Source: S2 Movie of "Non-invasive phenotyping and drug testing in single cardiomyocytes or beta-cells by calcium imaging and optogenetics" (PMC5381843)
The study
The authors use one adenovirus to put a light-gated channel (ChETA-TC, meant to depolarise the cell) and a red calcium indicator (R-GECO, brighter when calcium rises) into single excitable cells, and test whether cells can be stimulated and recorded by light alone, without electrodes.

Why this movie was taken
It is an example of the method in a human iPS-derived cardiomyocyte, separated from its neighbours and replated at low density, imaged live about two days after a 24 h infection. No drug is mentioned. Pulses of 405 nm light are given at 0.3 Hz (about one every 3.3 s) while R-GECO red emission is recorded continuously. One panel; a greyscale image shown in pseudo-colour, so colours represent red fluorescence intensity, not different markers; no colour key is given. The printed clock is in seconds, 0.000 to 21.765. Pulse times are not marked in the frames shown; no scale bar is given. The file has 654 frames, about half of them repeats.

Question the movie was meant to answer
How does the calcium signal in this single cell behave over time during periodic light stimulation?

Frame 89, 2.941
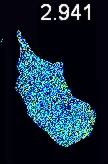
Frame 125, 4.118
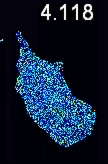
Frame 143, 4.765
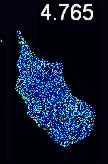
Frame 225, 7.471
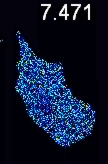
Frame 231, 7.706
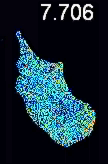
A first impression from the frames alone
The beat interval matches 80 image steps, which would be 0.3 Hz at about 24 images per second. Seen: onsets recur about every 4.71 s on the printed clock, not every 3.3 s, and the cell is at rest at times such as 16.118 and 20.471 when a 3.3 s rhythm would have raised calcium. The clock advances in steps of about 1/17 s, so the interval is about 80 distinct images. Inference: if the true acquisition rate were about 24 images per second, 80 images would last 3.33 s, exactly the stated pulse period. The clock would then be a playback clock, and every rise and decay time would shrink to about 0.71 of its printed value. This would reconcile one-to-one ChETA-TC pacing with the movie, but a slow intrinsic pacemaker remains possible because pulses are unmarked.

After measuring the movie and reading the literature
Heart-cell movie clock probably runs too slowly
In this movie one heart cell appears to beat more slowly than the light pulses meant to drive it, most likely because the printed clock is a fixed movie stamp and not the camera's real timing, although the deciding timing records are not available.

The tests that would settle this, acquisition timestamps and the laser trigger log, are not available. What follows is seen in one cell; its cause is inferred.

Seen: the cell fires whole-cell calcium transients 80.1-80.2 clock steps apart in 3 of 3 intervals, varying by 0.3%, with a fifth transient starting in the last frame. On the printed clock that is 4.72 s, whereas 0.3 Hz pulses should come every 3.33 s. Nothing happens 3.33 clock-seconds after an onset. The observation is confirmed, though these are clock steps; some images were dropped on encoding.

Dropped beats would give multiples of 3.33 s, so they do not explain it. A slow natural pacemaker could: the authors chose cells with spontaneous rates below 0.2 Hz, and single stem-cell heart cells elsewhere reach 7.2 s intervals. Spontaneous clusters vary by about 3%; at that variability such regularity has about a 1% chance, but about 10% if true variability were 1%. That weakens the rival without excluding it.

The adult-cell movie carries the same 1/17 s stamp. Its beats are exactly 15 images apart in 9 of 9 intervals, 0.88 clock-seconds, yet Fig 1C plots them about 1.03 s apart. So the stamp is unreliable there. This cuts both ways: the error runs in the opposite direction, and the figure's own times fit 16.4 images per second, with an apparent imaging gap at each pulse. In the beta-cell movie, stamped at its stated 10 Hz, 5 of 6 regions respond about every 10 s, as its caption requires. Methods say stamps were added in VideoMach during movie preparation.

For the stem-cell cardiomyocytes, durations in Fig 2E fall on a 0.040 s grid, not on 1/17 s or 1/24 s, suggesting 25 Hz, and Fig 2A has beats 3.32 s apart. But 80.2 steps at 25 Hz last 3.21 s, 4% short of the stated period; the first reader's 24 per second fits the period but fails the grid. A short gap per cycle might reconcile them; I did not demonstrate one. Transient widths could not decide, because four ways of decoding colour disagree.

I put a wrong clock in this movie at 80%. If so, the beat is ordinary one-to-one pacing, and durations read from the clock should be multiplied by about 0.7. The claim covers this movie only: a stamp that is too slow was seen in neither of the other two. The paper plots the expected interval; the passages read do not mention the mismatch.

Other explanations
1) True 17 images/s and a slow intrinsic pacemaker at 0.21 Hz. For: the authors chose cells with spontaneous rates below 0.2 Hz, close to 0.212 Hz; S1 was really acquired near 16.4/s; pulses unmarked; single hES cardiomyocytes span 0.44-7.2 s. Against: if true CV were 3% (mean of 19 hiPSC clusters) an observed CV this low over 3 intervals has chance about 0.01; at true CV 1%, 0.10, so this is evidence and not exclusion; clusters are not single cells; every pulse would have to fail. About 12%.
2) Clock right, pulses really given every 4.7 s. For: regularity, S1 near 17/s. Against: not in the stated series 0.3, 0.6, 1.2, 2.4 Hz. About 6%.
3) Intermittent capture of 3.33 s pulses: would give multiples of 3.33 s; 0 of 3 intervals do. About 1%.
4) R-GECO photoactivation in place of calcium: pulse-locked too and leaves the clock question untouched; S4 Fig legend (BAPTA) argues against. About 1%.
5) Decoding artefact: 654 file frames at 30/s = 21.8 s match the clock, so dropped images do not change the clock interval. Below 1%.

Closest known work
Nearest opened: PMC5381843 (source): same preparation and protocol; Fig 2A has the expected 3.3 s interval. What is left as new is only that the S2 movie's printed clock disagrees with it. PMC6773847 (opened, passages): hiPSC clusters, mean CV 0.030 at 0.78-1.92 Hz; yardstick only, not single paced cells. PMC8178324 (opened, passages): single hES cardiomyocyte intervals 0.44-7.2 s, so a 4.7 s intrinsic rhythm is possible. PMC6028913 (opened, passages; review): nothing on this clock. PMC10659987 and PMC5673656: search abstracts only. The search for playback/time-stamp mismatch found nothing on this movie.

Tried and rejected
Response at +3.33 clock-s: none. Transient width as a second clock: jet-mean and red decodings give CTD50 0.51 and 0.47, CTD90 1.13 and 1.00 clock-s (paper's 0.3 Hz maxima about 0.47 and 0.88), or 0.35/0.32 and 0.77/0.68 s at 25/s, inside the range; but summed RGB gives 0.96/1.59 clock-s (0.65/1.08 at 25/s, above range even after correction) and the warm-pixel fraction 0.39/0.59 (inside range uncorrected). So 2 of 4 decodings favour correction, 1 fits neither, 1 needs none: not used as evidence. Per-pulse imaging gap as in S1: would lengthen true intervals, so it cannot alone explain S2. Straight segments in the Fig 2A mean as missing samples: similar segments elsewhere, not used. First automatic peak search in S3 found only 3 events; a per-region test found five.

